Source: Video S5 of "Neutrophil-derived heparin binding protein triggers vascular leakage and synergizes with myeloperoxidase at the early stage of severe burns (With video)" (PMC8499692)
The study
The authors use burn patients' blood, cultured human endothelial cells and live mice and rats to study vessel permeability early after severe burns. They test two proteins from neutrophil granules, heparin binding protein (HBP) and myeloperoxidase (MPO).

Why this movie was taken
It tests recombinant HBP and recombinant MPO injected together into the tail vein (1.5 and 1 µg per g body weight); other movies test each alone. An anaesthetised C57BL/6 mouse has a flap of abdominal skin freed and its vessels imaged live on a Zeiss LSM 900 confocal microscope. Red is Texas Red dextran (70,000 MW), given intravenously as a plasma tracer. Three stacked panels are labelled Pre-injection, 2-10min and 60-120min; the whole recording represents 120 min. Frame interval is not stated and there is no running clock. Scale bar 50 µm. In the supplied frames panels are partly or wholly blank and a white bar crosses the layout; these are probably presentation or file effects, but this is unsure.

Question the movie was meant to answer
Does the distribution of the plasma tracer in and around the vessels differ before and after the combined injection, and if so, when and where?

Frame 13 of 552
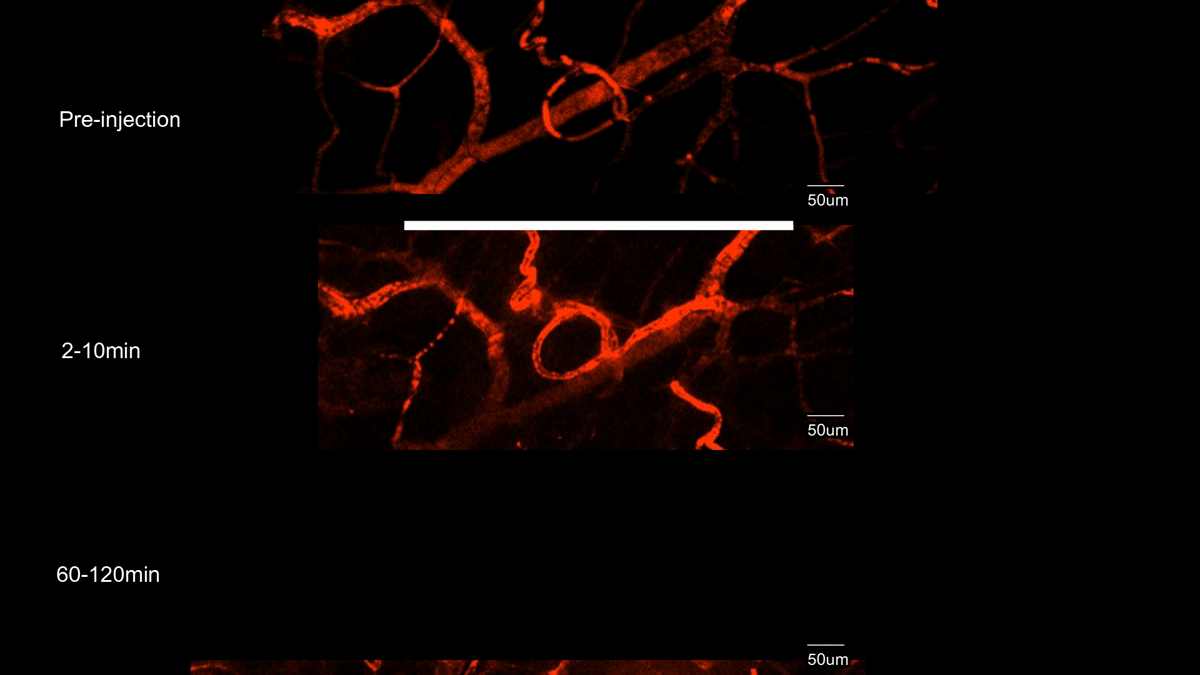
The system is the microcirculation of living mouse skin, where arterioles feed capillaries that drain into venules, all lined by a single layer of endothelial cells. The 70 kDa dextran stays in plasma about as well as albumin does, because endothelial junctions and the sugar-rich glycocalyx hold it back, so dextran in the tissue would report a failing barrier. In other work HBP loosens endothelial junctions, and cationic MPO binds heparan sulfate in the glycocalyx. The experiment asks whether the two together make vessels leak.

Before injection the barrier looks intact: dextran fills the branching network with sharp edges, and the tissue between is almost black. Dark gaps and speckles within the tracer are probably blood cells, which exclude it, passing nearly in single file through the narrow vessels.

The 2–10 min panel shows recognisably the same bed, with its looped vessel beside a wide, probably venular trunk. Most dextran is still inside vessels. The loop is brighter, while the trunk is dimmer and blurred, with faint haze nearby. This could be early leakage, but a shift in focal plane would also explain it, especially as another tortuous vessel has come into view. The 60–120 min panel is nearly blank, so late permeability cannot yet be judged.

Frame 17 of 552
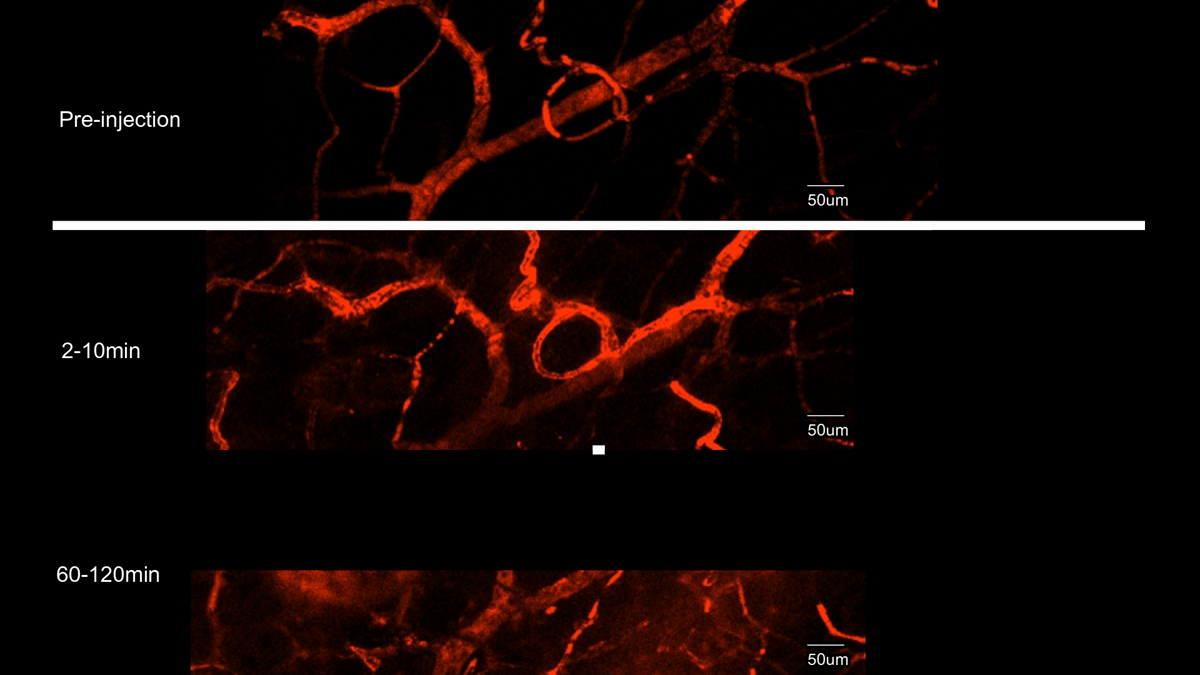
The barrier appears to have given way by the 60–120 min window: dextran now lies in the tissue as well as in the vessels. More of this panel has been uncovered, so the haze is newly displayed rather than seen spreading. It fills much of the space between a branching trunk and its finer vessels, and is densest in patches. Patchiness suggests leakage at particular segments, perhaps venules, where endothelial junctions are usually loosest, with dextran lingering in the matrix. Many vessels still carry tracer, so they remain plasma-filled, though they stand out less from the tissue.

At 2–10 min, the newly shown area is still mostly dark, with crisp vessels and only one faint patch beside a capillary. Together the panels favour delayed over immediate leakage, as if HBP and MPO need time to weaken the junctions or glycocalyx. Higher detector gain or out-of-focus vessels could add haze, and without an uninjected control, dextran's slow normal escape or flap surgery could contribute.

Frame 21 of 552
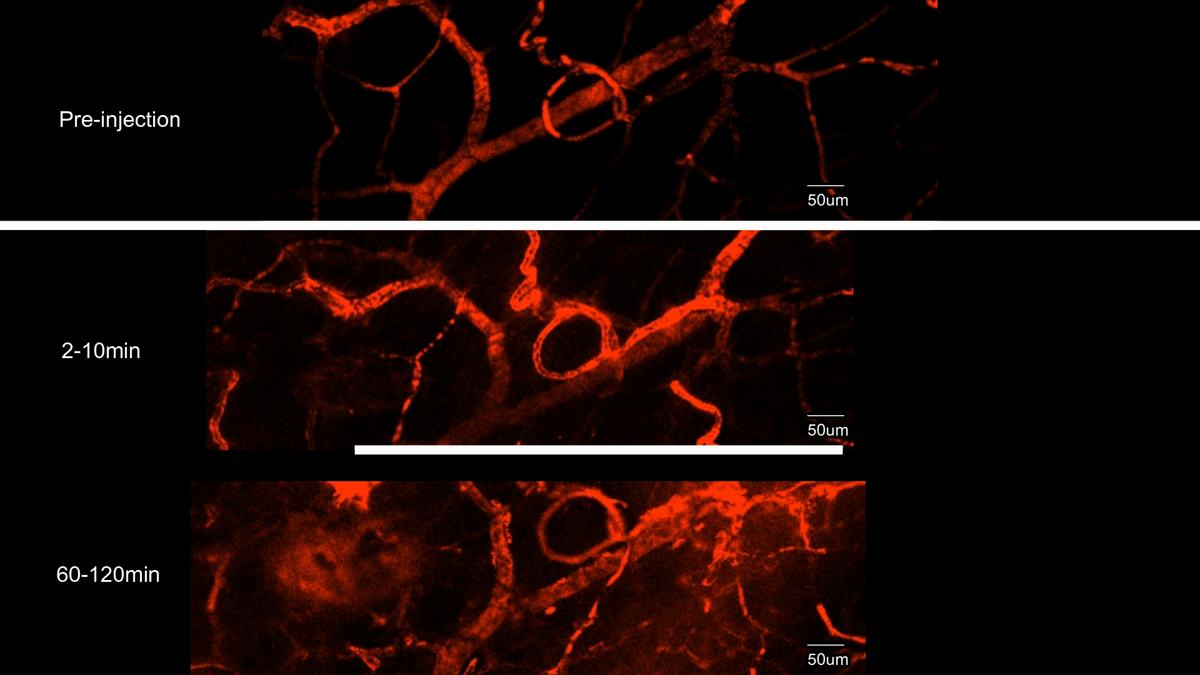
Late leakage now looks focal, because the newly uncovered part of the 60–120 min panel includes the loop and its neighbouring trunk and so allows a same-site comparison. Dextran lies dense and ragged around the trunk's branching end and hazes the tissue beyond it, where the 2–10 min panel had mostly clear tissue. The space inside the loop stays dark. A uniform rise in detector gain therefore cannot explain all the haze, although focus still could contribute.

The loop's wall probably still holds back dextran while junctions or glycocalyx around the trunk fail. This would fit a venular trunk and an arteriolar loop, but their identities are unproven. The large diffuse patch away from the trunk lies roughly where the faint 2–10 min patch was, so leakage there may have begun early and accumulated. Its dark holes are probably cells or skin structures that exclude tracer.

Bright grains along some vessel edges could be dextran trapped at the wall or taken up by cells. The panels show the outcome, not the moment of opening.

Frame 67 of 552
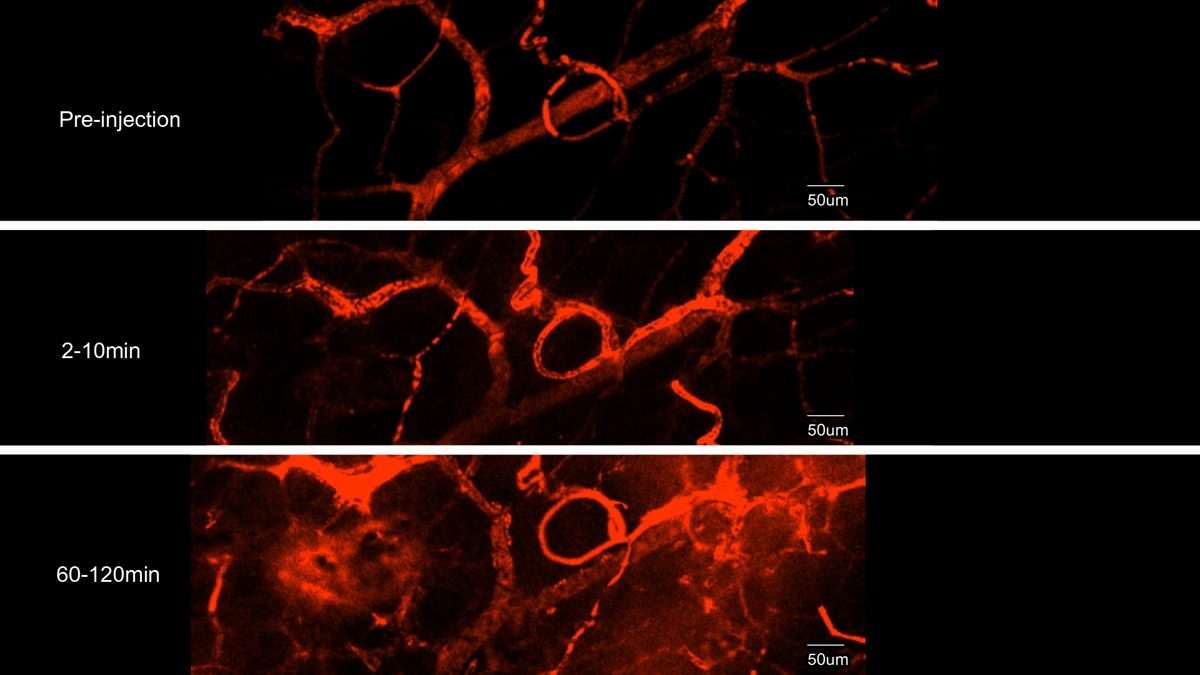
Dextran now appears to be building up in the tissue within the 60-120 min window, which fits a barrier that is still leaking. This panel is fully uncovered, so its changes can be followed directly. The diffuse patch grows denser, and haze thickens around the trunk's branching end. There, dextran outlines rounded dark spaces roughly 70 µm across, probably fat cells that exclude it while it fills the matrix between them.

The vessel above the patch showed separate blood-cell gaps at 2-10 min. Now it is a nearly solid, ragged-edged band, suggesting dextran has collected along or outside its wall, though signal saturation could hide the gaps. The loop brightens but its centre stays dark, so its wall still seems to hold.

The trunk dims mainly at the end, as the loop sharpens. That points to a focal shift rather than loss of plasma, and focus may also explain part of the late brightening. The 2-10 min bed barely changes, again favouring delayed leakage.

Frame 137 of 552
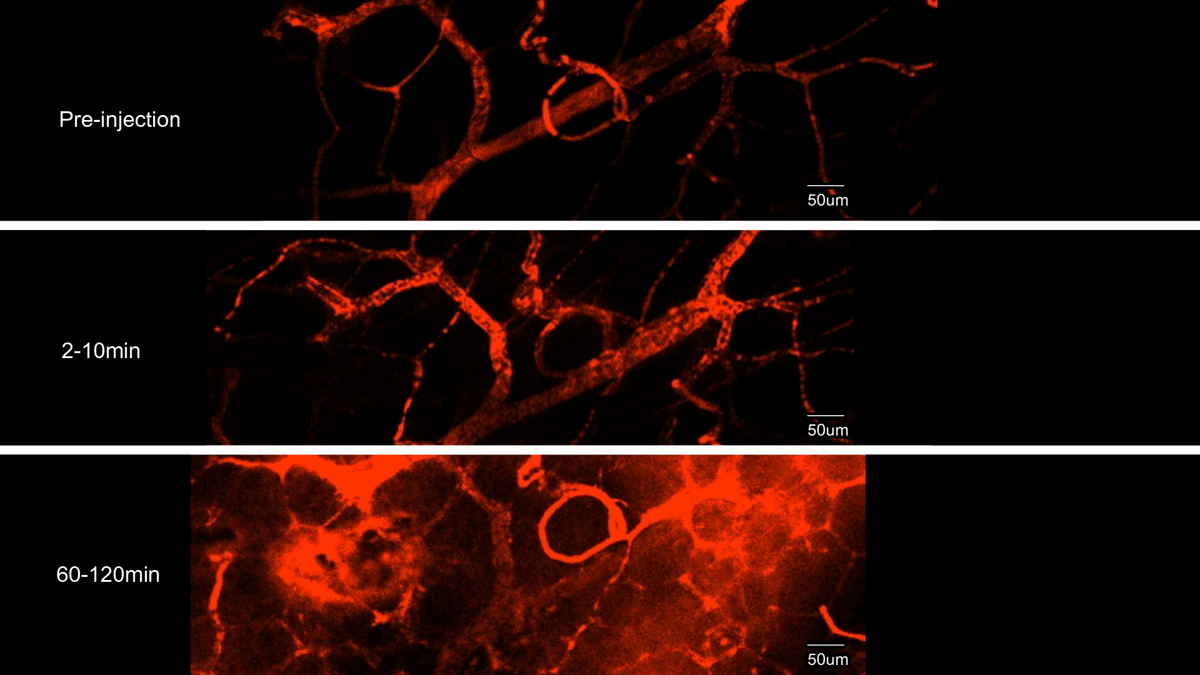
Dextran keeps building up in the tissue during the 60–120 min window, so escape through the barrier seems to be outpacing clearance. The diffuse patch and the matrix around the trunk's branching end brighten gradually, until vessel and tissue nearly merge there. The loop holds its sharp outline meanwhile, so a focal shift explains this rise less well than I suggested. Its interior gains only faint haze, which fits slow spread from leaky neighbours, although rising gain could contribute.

The lower trunk fades into the haze. Its plasma may be losing dextran, but scatter or slight defocus could also hide it.

At 2–10 min, the view switches abruptly to the trunk's depth: the loop dims while the trunk and fine branches sharpen, with blood-cell gaps visible. Their surroundings stay dark, so the trunk's earlier blur was probably focus, and the idea that the patch began leaking early is now weaker. The delay looks real.

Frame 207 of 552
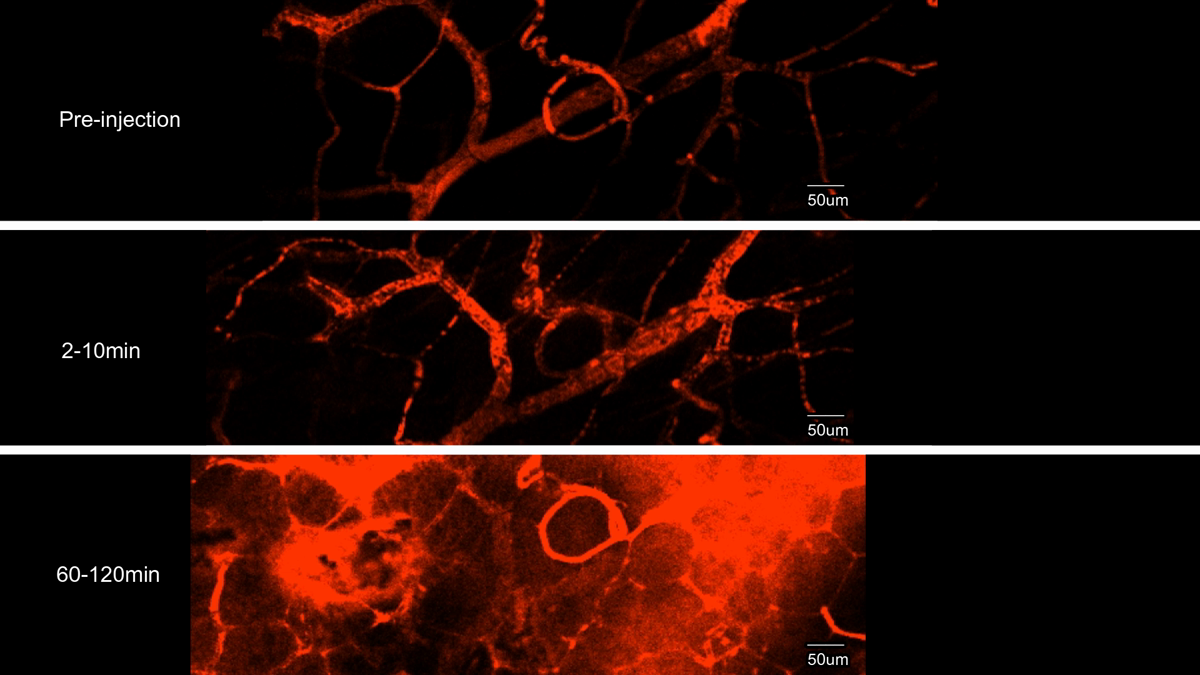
Dextran is still leaving the vessels faster than the tissue clears it during the 60–120 min window, and the leaked pool is spreading outward. The densest region expands from the trunk's branching end and saturates the signal there, while haze thins with distance, as expected if dextran escapes mainly near that end and then moves through the matrix. The rise is gradual at first, with a larger step near the end.

Farther out, dextran outlines more rounded spaces, supporting the idea of fat cells that exclude it. Near the branching end these spaces disappear, probably because dextran above and below them adds signal, rather than because it enters the cells. If albumin escapes similarly, plasma would lose some of the osmotic pull that retains water, favouring oedema.

The loop stays sharp, with a slightly hazier interior. At 2–10 min, blood-cell gaps change position, consistent with flow, while the tissue stays dark.

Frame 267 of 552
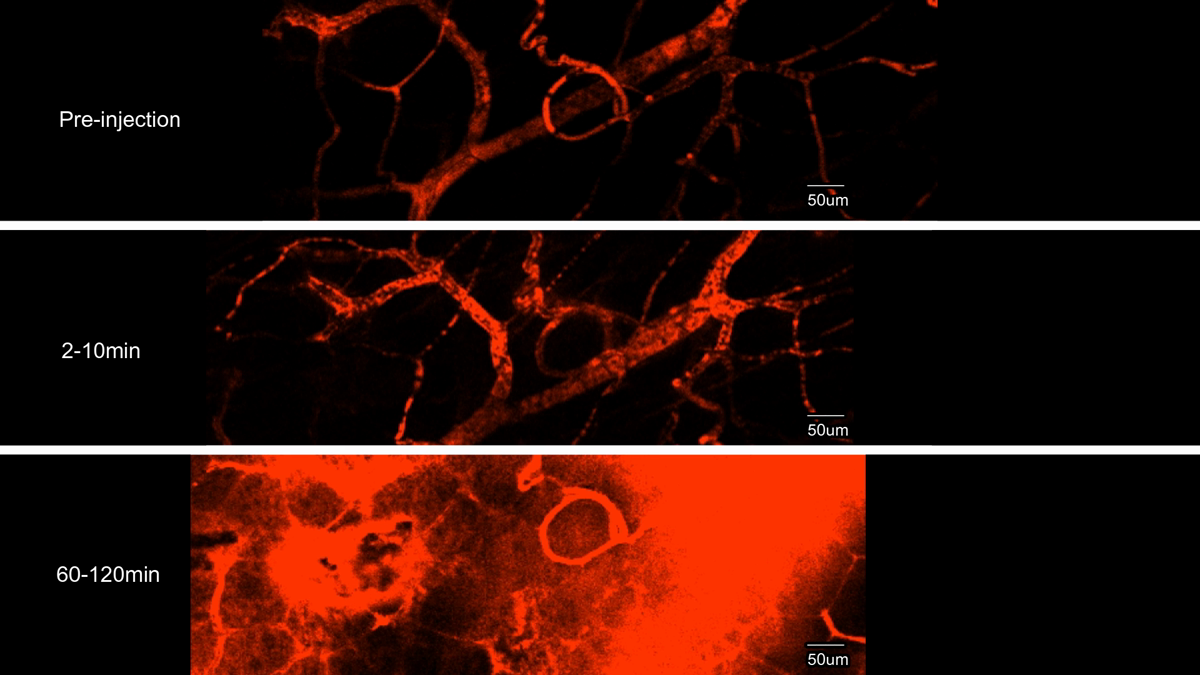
The leak around the trunk's branching end has become a large, merged pool, so the barrier there is probably still passing dextran into the matrix faster than it is cleared. The saturated area grows about 2.6-fold, spreading past the loop's near side and down across the neighbouring fat-cell-like spaces, erasing their outlines. It grows throughout the interval, but in jumps with brief retreats. Dextran that has left the vessels could not withdraw and return so quickly, so changes in depth or overall brightness must be adding to the apparent spread. Because the signal is saturated, the pool's edge marks a brightness threshold rather than a true diffusion front.

The loop's wall remains distinct, but its interior is hazier, which fits dextran spreading in from outside, though slow leakage across the loop's own wall is now harder to exclude.

Tissue almost everywhere brightens by about half, including the sheltered, still dark tissue around the vessel in the far lower corner. A broad rise in gain or glare from pooled dextran therefore cannot be excluded here, unlike in the earlier, more regional brightening. Fine vessel outlines also blur, suggesting a shift in depth, perhaps from oedema lifting the tissue. The 2–10 min tissue stays dark.

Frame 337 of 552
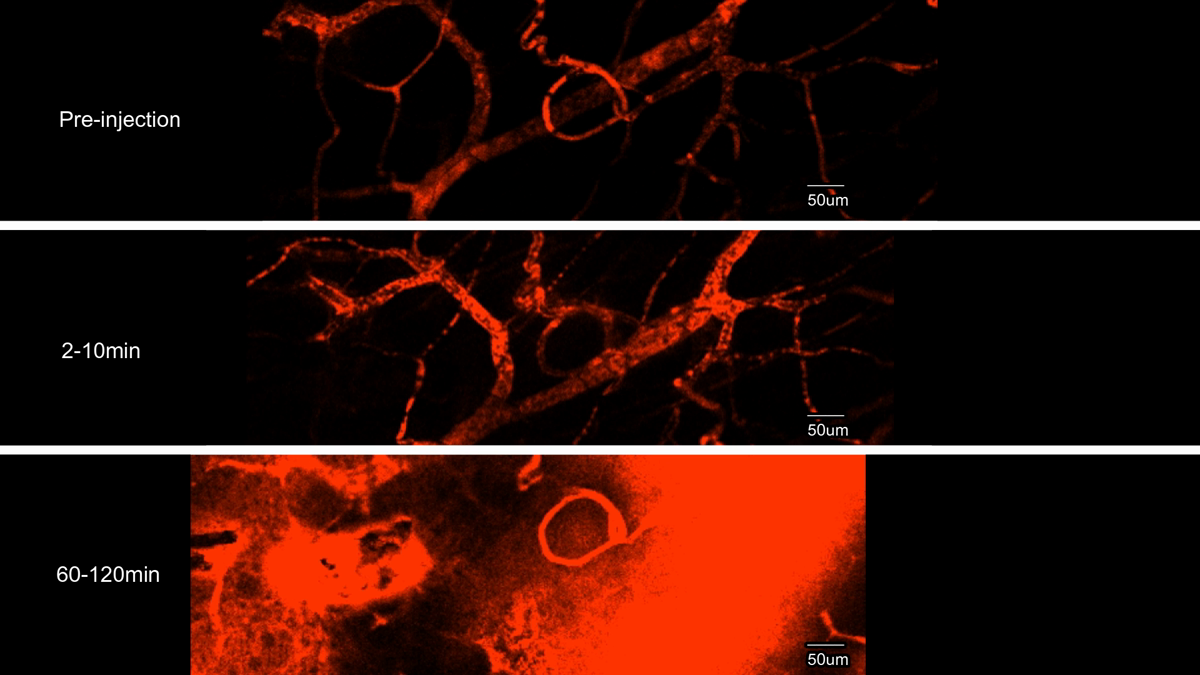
Dextran stays concentrated in two dense pools in the 60–120 min window, while their growth comes to a halt. The trunk-side pool advances roughly 25 µm toward the vessel in the far lower corner early in the interval, which fits continuing escape and spread through the matrix, and then its edge barely moves. Escape may now be balanced by clearance, or the imaging depth may have settled; saturation hides any further rise within the pool. The separate patch fills in slightly and its dark holes shrink a little, so dextran may still be accumulating around whatever excluded it, or glare from above is covering it.

The tissue between this patch and the loop gradually darkens, and its fine vessels fade. Lymphatic or venous clearance could contribute, but losing vessels and haze together fits a changing focal plane better. Total leakage therefore cannot be read from brightness alone.

The loop's wall stays sharp. Its interior keeps a haze that looks no denser beside the wall, which gives no sign of leakage across it. The 2–10 min tissue remains dark around vessels with distinct blood-cell gaps, so the early barrier still appears intact.

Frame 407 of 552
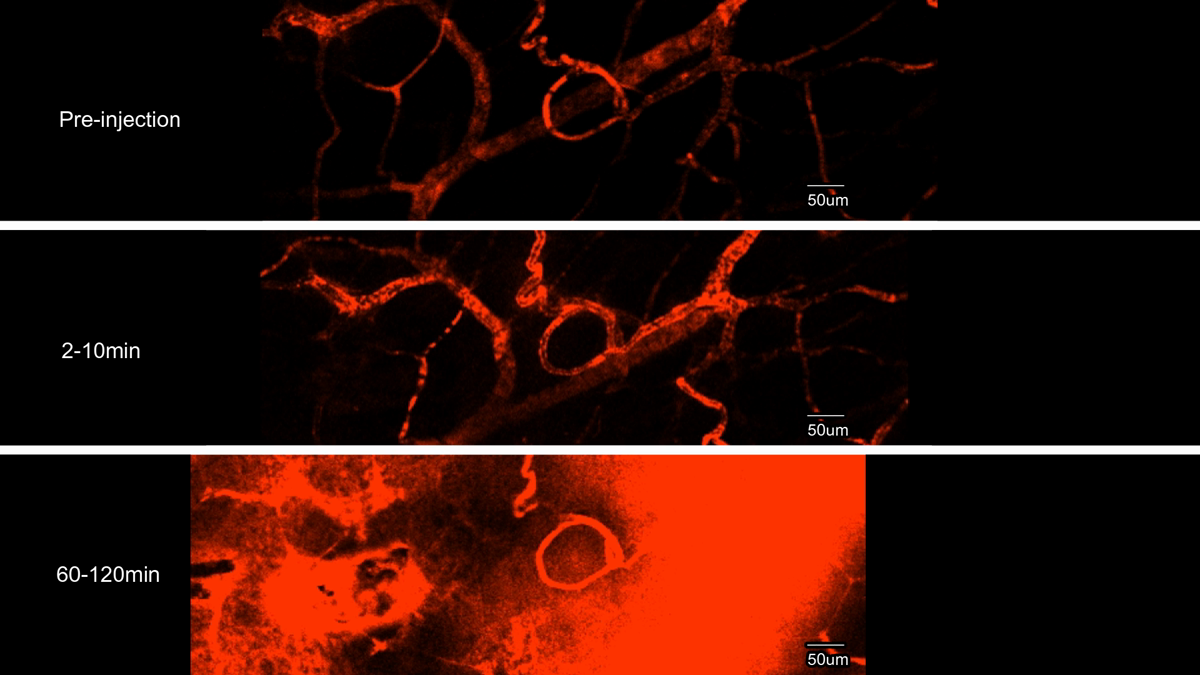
The early barrier still looks intact at the loop's depth, not only at the trunk's. The 2–10 min view refocuses gradually from the trunk back to the loop, the level from which this panel began. Tissue around the branching end is no hazier than it was then, so no leak has visibly built up there during this early window. At this depth the loop continues into a narrow vessel running along the trunk toward its branching end. That pairing fits an arteriole beside a venule, though neither is proven. Along much of the loop, plasma dextran lines both walls around a darker core, as expected when red cells travel centrally.

In the 60–120 min window, the dextran pools persist. Haze in and around the loop first thins, then rises again once the tissue starts to move, so it gives no clear sign of further spread through the matrix. Late in the interval the whole bed begins to swing back and forth within its plane between successive images, with loop and patch moving together and the swings growing to roughly 20 µm; by the end it lies about 35 µm from where it began. The patch's changed position is therefore tissue movement, not dextran advancing. The movement probably carries the bed through different depths as well. The loop's wall remains sharply outlined.

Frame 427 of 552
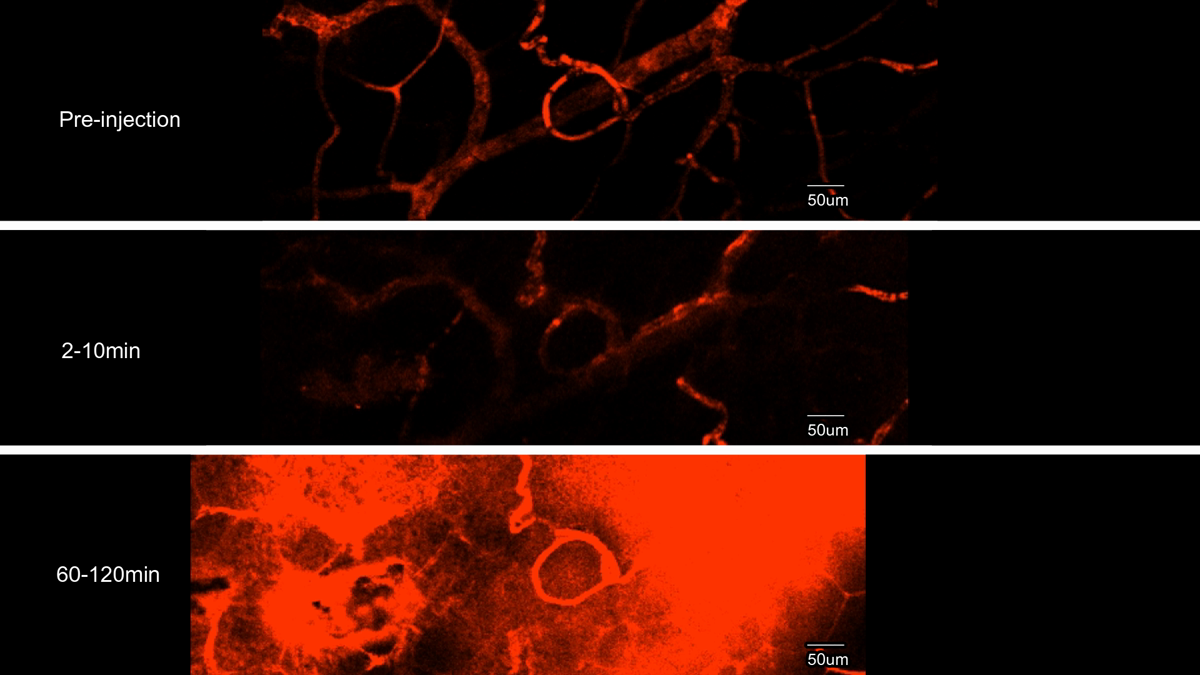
The possible early leak beside the patch does not seem to be growing. The 2–10 min view abruptly changes depth: vessels across the bed dim together, too widely and suddenly for plasma dextran to have escaped, and a faint, grainy haze appears beside the capillary. It lies where the dense late patch sits relative to the loop. This is probably the faint patch seen when the panel was first shown, and it is about as bright now as then. When the view was focused on the loop during the last interval, the patch was fainter than at the start. A leak that continued through these minutes should have brightened it. An autofluorescent skin structure confined to this depth fits better, although a small leak completed before the panel began cannot be excluded, because the pre-injection panel shows no comparable depth.

In the 60–120 min window, the bed keeps swinging between successive images, now by roughly 20–40 µm, and the haze between patch and loop rises and falls with it. The saturated trunk-side pool loses part of its lower margin and fine vessels reappear, as expected if movement is changing the depth rather than dextran being cleared. The loop's wall stays distinct. Widespread leakage still looks delayed.

